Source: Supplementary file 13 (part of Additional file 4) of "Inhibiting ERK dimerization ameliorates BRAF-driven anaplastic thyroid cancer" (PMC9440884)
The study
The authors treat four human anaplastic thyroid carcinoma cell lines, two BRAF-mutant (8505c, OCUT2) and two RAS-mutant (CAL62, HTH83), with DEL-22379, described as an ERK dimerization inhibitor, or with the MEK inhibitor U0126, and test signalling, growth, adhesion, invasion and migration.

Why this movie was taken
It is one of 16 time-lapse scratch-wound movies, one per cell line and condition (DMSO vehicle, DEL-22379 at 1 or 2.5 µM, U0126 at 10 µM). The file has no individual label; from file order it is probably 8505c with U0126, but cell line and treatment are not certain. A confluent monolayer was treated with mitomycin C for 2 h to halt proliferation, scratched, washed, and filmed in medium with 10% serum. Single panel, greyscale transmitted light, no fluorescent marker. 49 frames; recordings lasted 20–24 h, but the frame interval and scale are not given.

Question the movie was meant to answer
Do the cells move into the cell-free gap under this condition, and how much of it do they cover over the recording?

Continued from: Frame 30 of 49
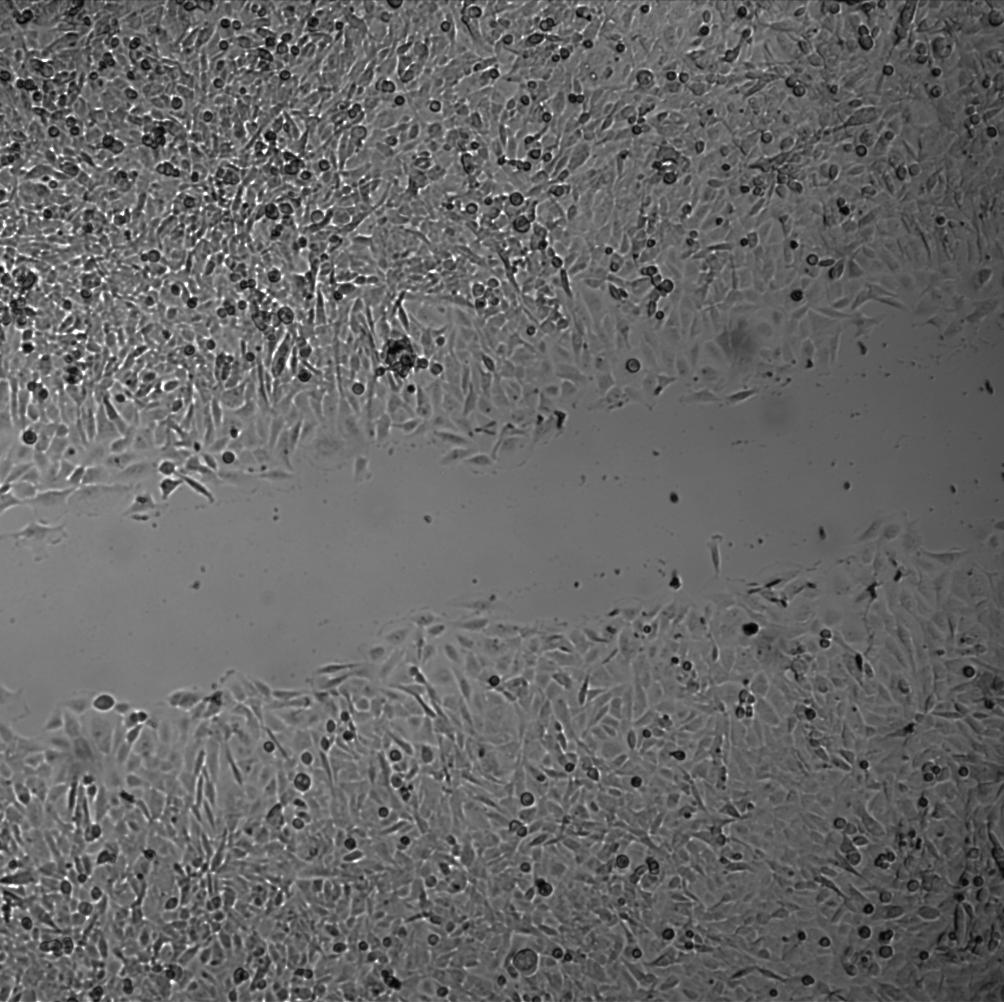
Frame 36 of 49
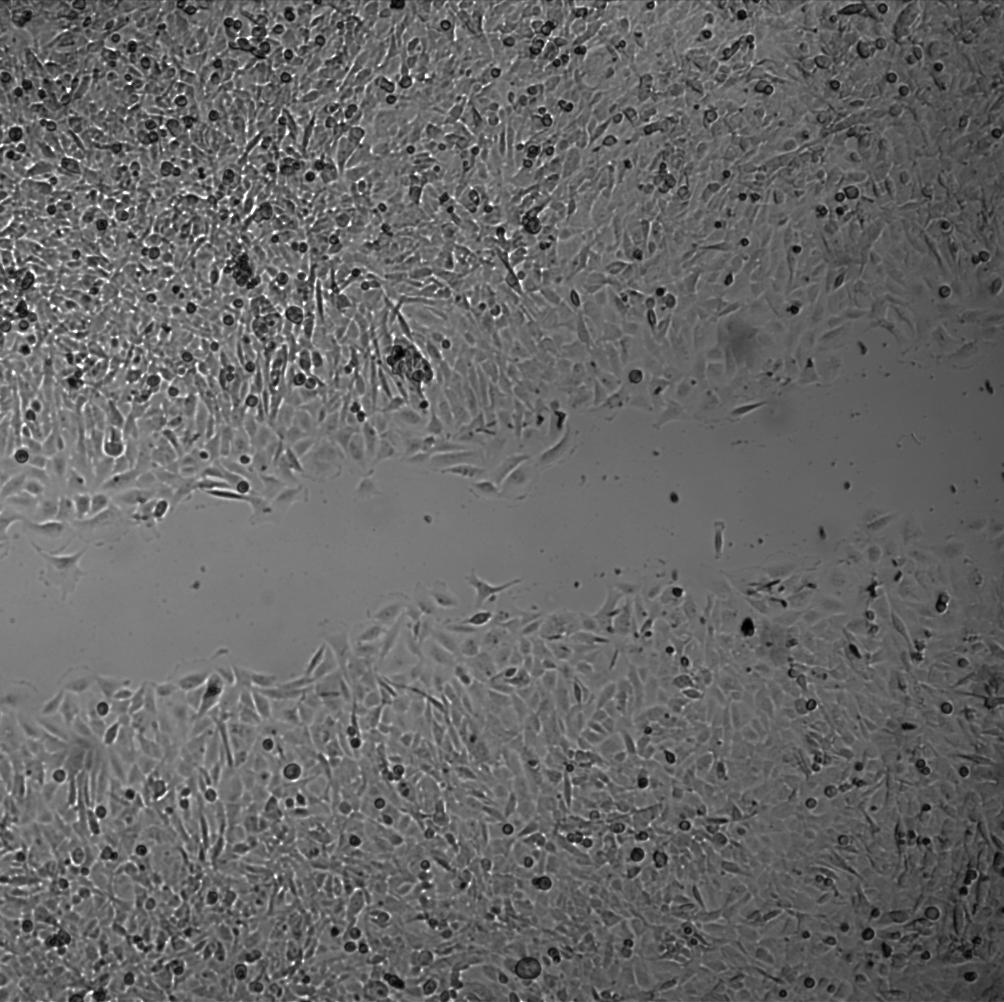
Collective advance continues: the middle of the gap has narrowed by roughly another fifth, with both fronts contributing. Broad, flattened cells now form the upper border while those behind stay long and aligned toward the gap, probably because lower density at the edge lets cells spread while those behind are stretched and steered by their neighbours.

The large rounded cell on the lower border has probably divided. It stays spherical to frame 32, then at frame 33 is two bodies; the one nearer the gap spreads within two frames, while the other stays round. The pair from the earlier division beside it has flattened into the border by then, so daughters can rejoin the advancing edge.

Single-cell breakaway also continues. The multi-protrusion leader has moved farther inward and become star-shaped; a similar cell has stretched ahead of the lower front. The lower spindle lies clear of the margin but has gained little ground. Two upper-border spindles instead slide along the edge, so leaving the sheet still costs directional persistence.

Deeper in the upper sheet, rounded cells have gathered into a new dark clump, and the ridge's old knot has broadened, either loosening or collecting neighbours. Weakly attached or dying cells could both aggregate this way. The persistent round border cell has still not re-spread.

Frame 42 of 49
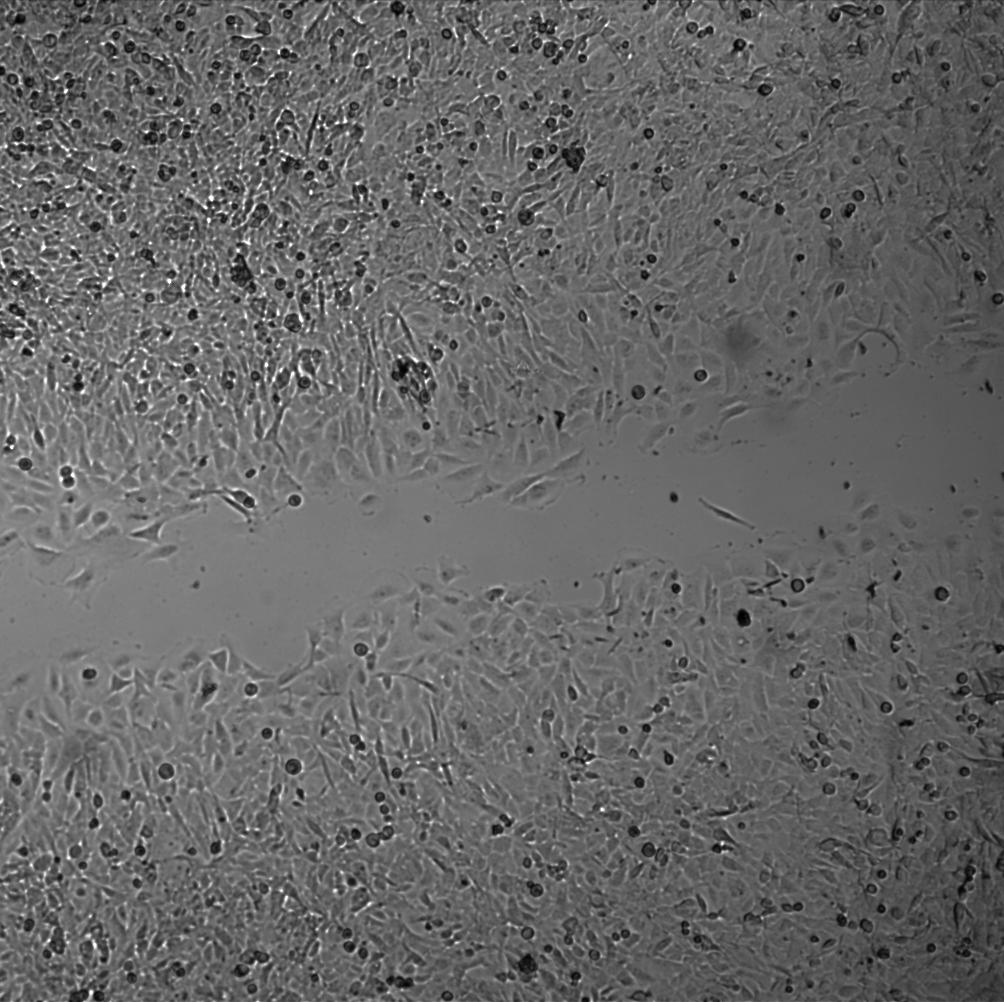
The sheets keep closing on each other and are overtaking their own scouts, while several cells at the borders round up and some divide. Around its middle the gap narrows by another fifth to a quarter. On the upper side, followers draw level beside the star-shaped leader, which has become more compact, so breakaway adds little lasting lead.

Two divisions stand out. A lower-border cell rounds at frame 36, is a dumbbell of two equal bodies at frame 37, and by frame 38 two flat cells lie in its place. Just behind the upper front, another cell rounds at frames 40–41 and is two equal bodies at frame 42. Mitomycin C has therefore left some cells able to complete mitosis, and daughters can re-spread within one frame.

Other rounding is less clear. A leading upper cell is round at frames 37–39, two-lobed at 40, and spread cells occupy its place by 42. The lower star-shaped cell contracts back to the border, rounds at frame 40, becomes lumpy at 41 and is smoother and elongated at 42, so it probably survives the blebbing. Another flattened upper-edge cell has just rounded; the persistent round border cell remains unspread.

The lone lower spindle lengthens abruptly and turns oblique to the gap, consistent with unsteady polarity without neighbours. A further dark clump appears quickly deep in the upper sheet, so it may be floating cells that settled rather than local gathering.

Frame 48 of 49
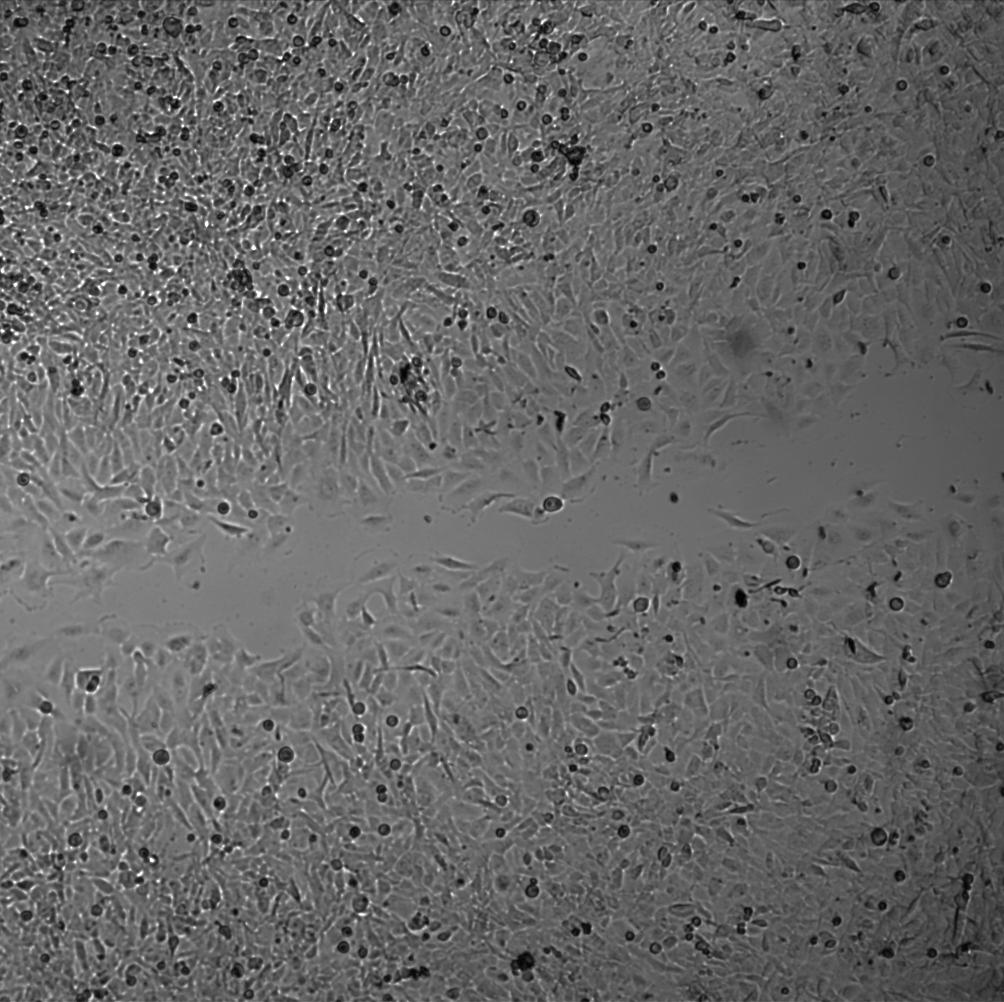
The sheets keep closing collectively to the end, narrowing the middle of the gap by roughly another quarter to a third, though the far end closes more slowly. Followers have drawn level with the star-shaped leader and nearby scouts, reinforcing that breakaway gives little lasting lead. The lone lower spindle stays near its previous place but becomes flatter while the lower front approaches.

Rounding at the upper border is followed by violent blebbing but not obvious cell loss. Two contracted edge cells become lumpy at frames 43–44, yet by frames 45–46 flat cells lie where they were, with small round bodies left beside them. Blebs occur in spreading, cytokinesis and apoptosis (PMC6391022). Because flat cells reappear so fast, late mitosis or reversible contraction with re-spreading is at least as likely as apoptosis; neighbours moving in over dying fragments cannot be excluded. Just behind this edge, the pair formed at frame 42 flattens by frame 44 into the sheet, as expected for daughters recovering adhesion. Farther along, a spread leading cell contracts and rounds within the last few frames; its fate is not yet known.

A continuous gap remains, so contact between fronts has not yet stopped migration. If U0126 is present, MEK inhibition permits substantial but incomplete closure; whether it slows closure requires the vehicle control.

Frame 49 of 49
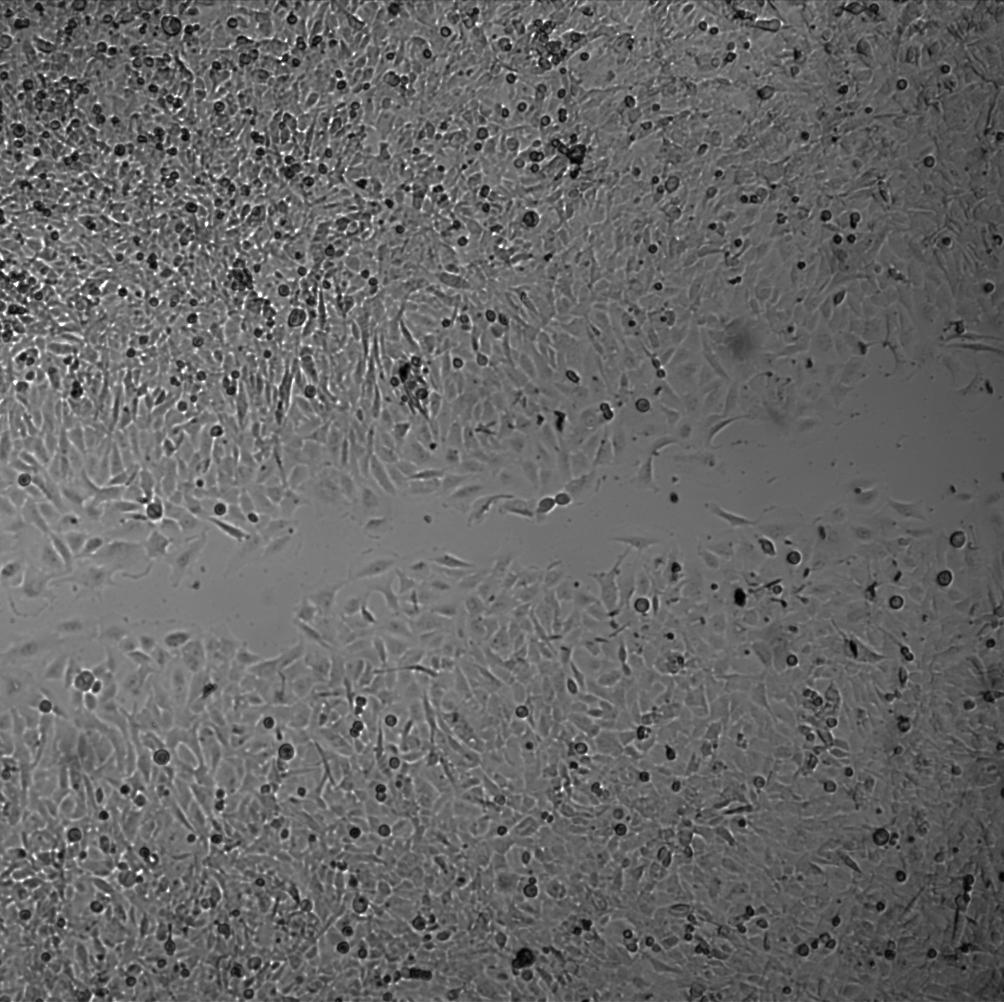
Another border cell has divided, confirming that the mitomycin C block is incomplete up to the end of the recording. The upper-front cell that I left rounded is now two smaller, smooth, similar-sized bodies joined end to end, as expected from cytokinesis after mitotic rounding. The movie ends before either body re-spreads, so the survival of these daughters is untested, although earlier pairs flattened within a frame or two.

The dividing cells probably took up too few DNA crosslinks, or passed a weak damage checkpoint. TP53 is mutated in about 63% of anaplastic carcinomas (PMC11816221), and 8505c, the probable line here, was established as a p53-mutant line. Some of the earlier rounding was therefore mitosis, and some of the lumpy cells may have been dividing too.

Over this one interval, the fronts barely move and a continuous gap remains, so one division adds negligible cover, and closure still comes mainly from collective migration and spreading. If U0126 is present, it has stopped neither migration nor every division; any slowing needs the vehicle control.

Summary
Two sheets of anaplastic thyroid cancer cells close a scratch mainly by collective crawling and spreading, while some border cells still divide. Border cells probably use actin-driven lamellae and new adhesions to advance, while weak cell–cell contacts carry followers along yet let some leaders escape. Spread evenly over 20–24 h, frames are about 25–30 min apart.

At frame 1 the gap is nearly empty and much of each margin is rolled up. By frame 4 lamellae emerge. By frame 10 (about 4–4.5 h) both fronts are moving and leaders have detached. The rolled ridge and the compact clump gradually disperse into the sheet, leaving one dense knot. By frame 24 (about 10–11.5 h) the gap is roughly half its starting width. Around frames 30–36 (about 12–17.5 h) cell rows behind the upper border lie aligned toward the gap, and broad, flat cells form the edge. Detached cells change heading and are mostly overtaken. From about frame 12 onward individual border cells round up and split in two. Late in the movie others bleb, with flat cells soon in their place. A narrow continuous gap remains at frame 49.

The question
Yes, the cells move in from both sides. Frames 10, 24, 36 and 49 show the gap at roughly four-fifths, half, a third and a fifth of its starting width. About 70–90% of the width is covered by the end, most around the middle and least at the far end. Closure is slower in absolute terms in the second half: about half the starting width is lost by frame 24 and about a third after it.

The movie answers clearly whether these cells migrate, but only partly what the treatment does, because its label is uncertain. The first movie of the series shows similar spindle cells and is probably the vehicle control, if file order holds. Its gap was narrower at mid-recording, yet about as much remained at the end. The two movies between them differ more, one closing completely and one keeping a wider gap, so one movie per condition cannot separate a drug effect from ordinary variation. A small effect of U0126 would not be surprising: at 10 µM it did not significantly slow wound closure by dermal fibroblasts (PMC7529912).

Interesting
Division escapes mitomycin C. Border cells or cells just behind them round up and become two similar bodies at about frames 12, 29, 33, 37, 42 and 49, and in the clearest case two flat cells lie there one frame later. Arrest is therefore incomplete, and some cover could come from proliferation. I am confident that cells divide, but not how much cover this adds. EdU and phospho-histone H3 staining, or a live nuclear reporter, would measure it.

Leaving the sheet may cost direction. Detached cells reach the gap first, then repeatedly contract, turn and are overtaken (frames 10–48). Neighbours may stabilise polarity. I am fairly confident in the behaviour, less in the cause. Tracking persistence of attached and isolated cells, with and without N-cadherin or α-catenin knockdown, would test it.

Pull may reach deep into the sheet. Rows behind the former ridge align toward the gap by frames 30–36, and the dense knot shifts inward with them. Tension through contacts could do this, though lower density or independent guidance might too. I am moderately confident. Traction-force microscopy, or laser ablation of leaders, would separate these.

